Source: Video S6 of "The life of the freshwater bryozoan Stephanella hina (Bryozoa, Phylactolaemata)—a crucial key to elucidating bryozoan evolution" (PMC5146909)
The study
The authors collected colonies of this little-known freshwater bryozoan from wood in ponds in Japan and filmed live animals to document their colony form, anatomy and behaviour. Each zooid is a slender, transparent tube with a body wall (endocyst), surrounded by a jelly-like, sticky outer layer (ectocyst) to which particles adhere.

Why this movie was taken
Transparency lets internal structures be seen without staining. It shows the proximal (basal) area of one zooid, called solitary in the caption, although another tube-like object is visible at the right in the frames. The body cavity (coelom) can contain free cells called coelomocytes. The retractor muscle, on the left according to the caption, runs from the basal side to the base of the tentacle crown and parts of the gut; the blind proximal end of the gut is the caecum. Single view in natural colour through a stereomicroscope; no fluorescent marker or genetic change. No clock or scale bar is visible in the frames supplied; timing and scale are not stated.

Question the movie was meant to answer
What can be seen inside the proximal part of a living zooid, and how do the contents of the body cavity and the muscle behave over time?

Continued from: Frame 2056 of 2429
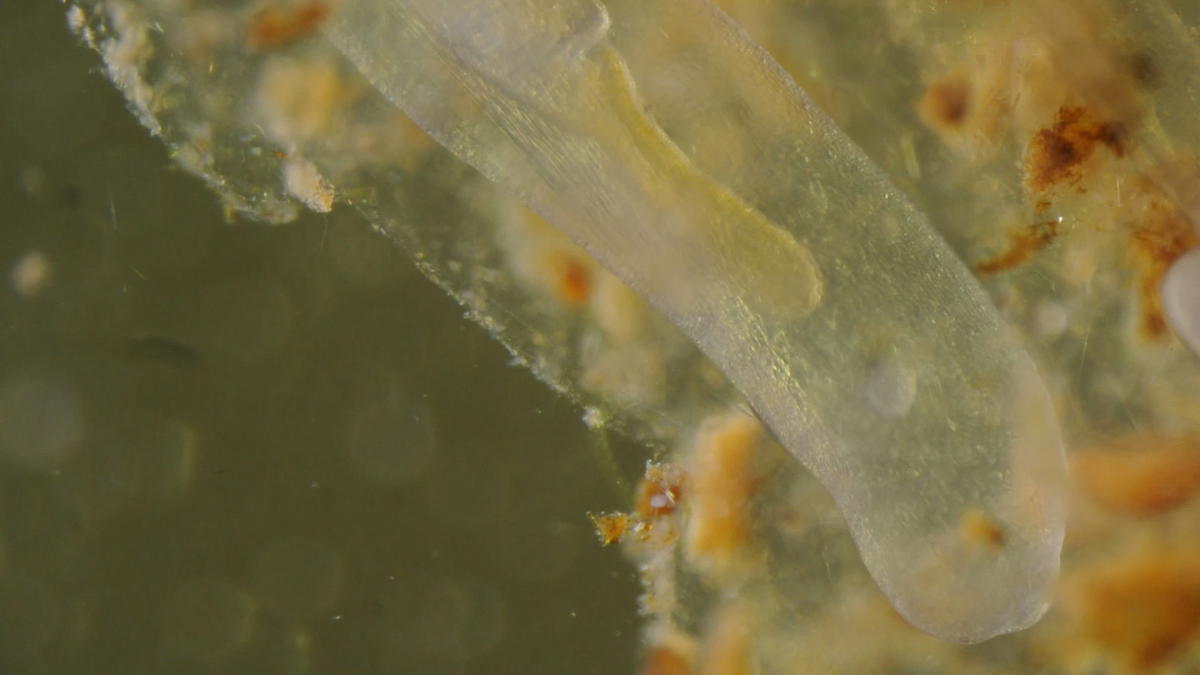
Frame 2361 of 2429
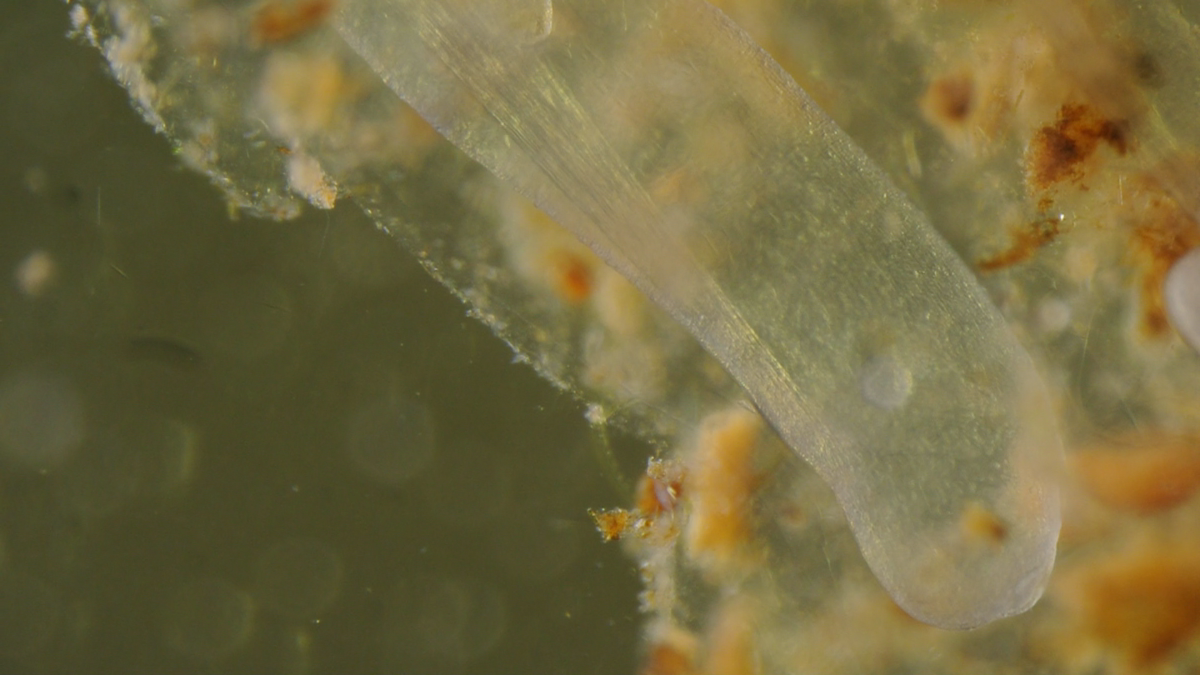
The polypide keeps gliding outward without reversing, its caecum moving faster in the first half of the interval, then at about half that speed. Its blind tip is still just in view, so protrusion is well advanced but perhaps unfinished. The slowing could mean that the driving pressure is easing or that resistance is growing as the body extends.

The retractor changes as a relaxing, stretched muscle should. Glinting streaks near the base give way to long, straight fibres running from the basal wall toward the polypide, although the departing gut also uncovers them.

The endocyst's blind end draws in by about 5% of the tube's width and its small crease smooths, by more than the neighbouring ectocyst particles move. The same subtle change accompanied the first re-protrusion, so it is probably real: body-wall contraction helping to pressurise the coelom, or fluid shifting distally behind the gut. The tube's width at mid-length hardly changes. Specks in the vacated coelom drift clearly toward the base, opposite to the gut, at roughly a tenth of the tube's width every five frames. They are probably coelomocytes carried by moving fluid, though single cells cannot be followed.

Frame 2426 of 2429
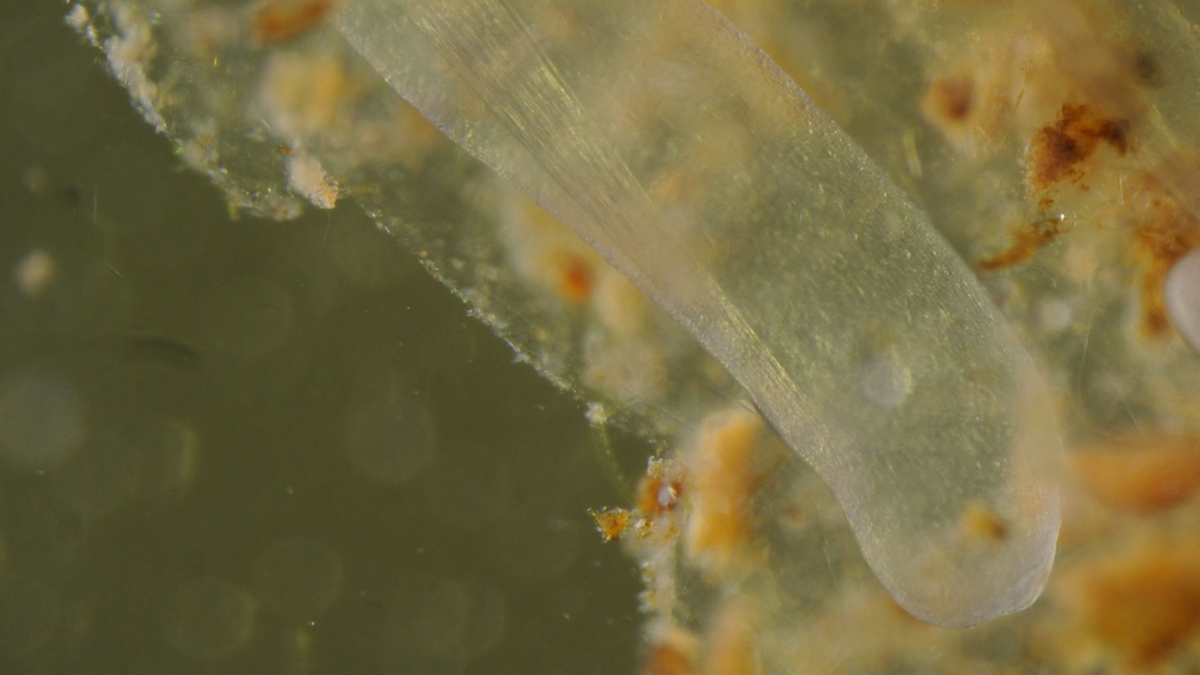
The polypide carries its second re-protrusion past this basal region: the last of the caecum's blind tip slides out of view in the first third or so of the interval and does not return. The crown is far beyond the view, so I cannot tell when extension ends. Both evoked withdrawals have now been followed by a slow return outward, showing that the defensive reflex is reversible and repeatable.

The retractor lies as long, straight fibres from the basal wall toward the departed gut, without bunching, as expected of a relaxed, drawn-out muscle. The endocyst keeps its width and its rounded base hardly moves, so any remaining squeeze is slight or occurs elsewhere.

Specks and short streaks in the cleared coelom keep drifting toward the base beside a still wall and a stationary round body. With the gut barely moving, this supports a continuing coelomic circulation carrying coelomocytes, perhaps driven by ciliated lining. The return stream and the path of any one cell remain unresolved.

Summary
The zooid works as a hydrostat: endocyst and coelomic fluid form a pressurised tube in which the polypide slides, with the retractor anchored basally. No clock is visible, so times are frame numbers. At first the polypide is retracted, its reddish crown base just in view. From about frame 206 the caecum creeps distally, unprovoked, then speeds up and leaves the view before frame 581, exposing straight retractor fibres. The polypide stays outward until a needle touches the ectocyst (frame 936). By frame 941 caecum and crown base are back, the tube is about a tenth wider, and a pale, streaked mass, probably shortened retractor, fills the muscle's side. After a rest, the polypide slides slowly outward, leaving view by frame 1551. A second needle visit is followed by another withdrawal between frames 1706 and 1711. A third (about frame 1746) produces no further pull in the already withdrawn animal. Re-protrusion begins between frames 1751 and 2056, and the caecum leaves view again after frame 2361. Throughout, the blind end stays rounded and nearly fixed. The expanded crown is never seen; only its base appears, when withdrawn.

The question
Largely answered. Inside the proximal zooid we see the caecum, the retractor, a roomy coelom with fine specks and, in withdrawal, the crown base. Muscle and gut behaviour is clearest: long, straight fibres when the polypide is out (frames 581, 1551, 2426), and a bunched, streaked mass just after the first withdrawal (frame 941), giving way to straighter fibres as the gut leaves (frames 1246, 2361). After the second withdrawal, fibres were too blurred to confirm shortening (frame 1711). Specks in the coelom drift, on average, toward the base whether the gut is resting, leaving or gone, at roughly a tenth of the tube's width per five frames late in the movie. They are therefore probably coelomocytes in a continuing circulation. Single cells could not be followed, and the return stream and driving force remain unresolved. The large round body is probably on or outside the wall.

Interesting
1. The polypide withdraws within five frames but takes hundreds to return, after both effective touches. This suggests that a fast retractor works against slow hydrostatic protrusion. I am confident of the asymmetry, less so of its mechanism. The retractor fibres are smooth muscle in this species (PMC7654017), which makes the speed more striking. High-speed filming with coelomic pressure recording, or muscle relaxants, could test it; calibrated touches would establish the threshold.

2. The tube narrows by about 9% at mid-length over the first protrusion and again after the first touch, but only about 4% in the last; it widens by about a tenth at the first withdrawal. Circular wall muscle may squeeze the coelom, or the wall may passively follow gut and fluid. Narrowing continued after the caecum had left (frames 581–886), which favours muscle tone. I am confident of the width change, moderately of an active squeeze. Tracking wall width along the whole zooid together with crown position, and blocking wall muscle, would help.

3. Coelomic specks drift basally even when the gut rests (for example frames 951–1096 and 1756–1871), so the flow is not just fluid refilling the space behind the polypide. Confidence is high for the direction in this focal plane and moderate for a closed circulation. Full-rate filming at several focal depths, and imaging cilia on the coelomic lining, could trace the loop and its cause.

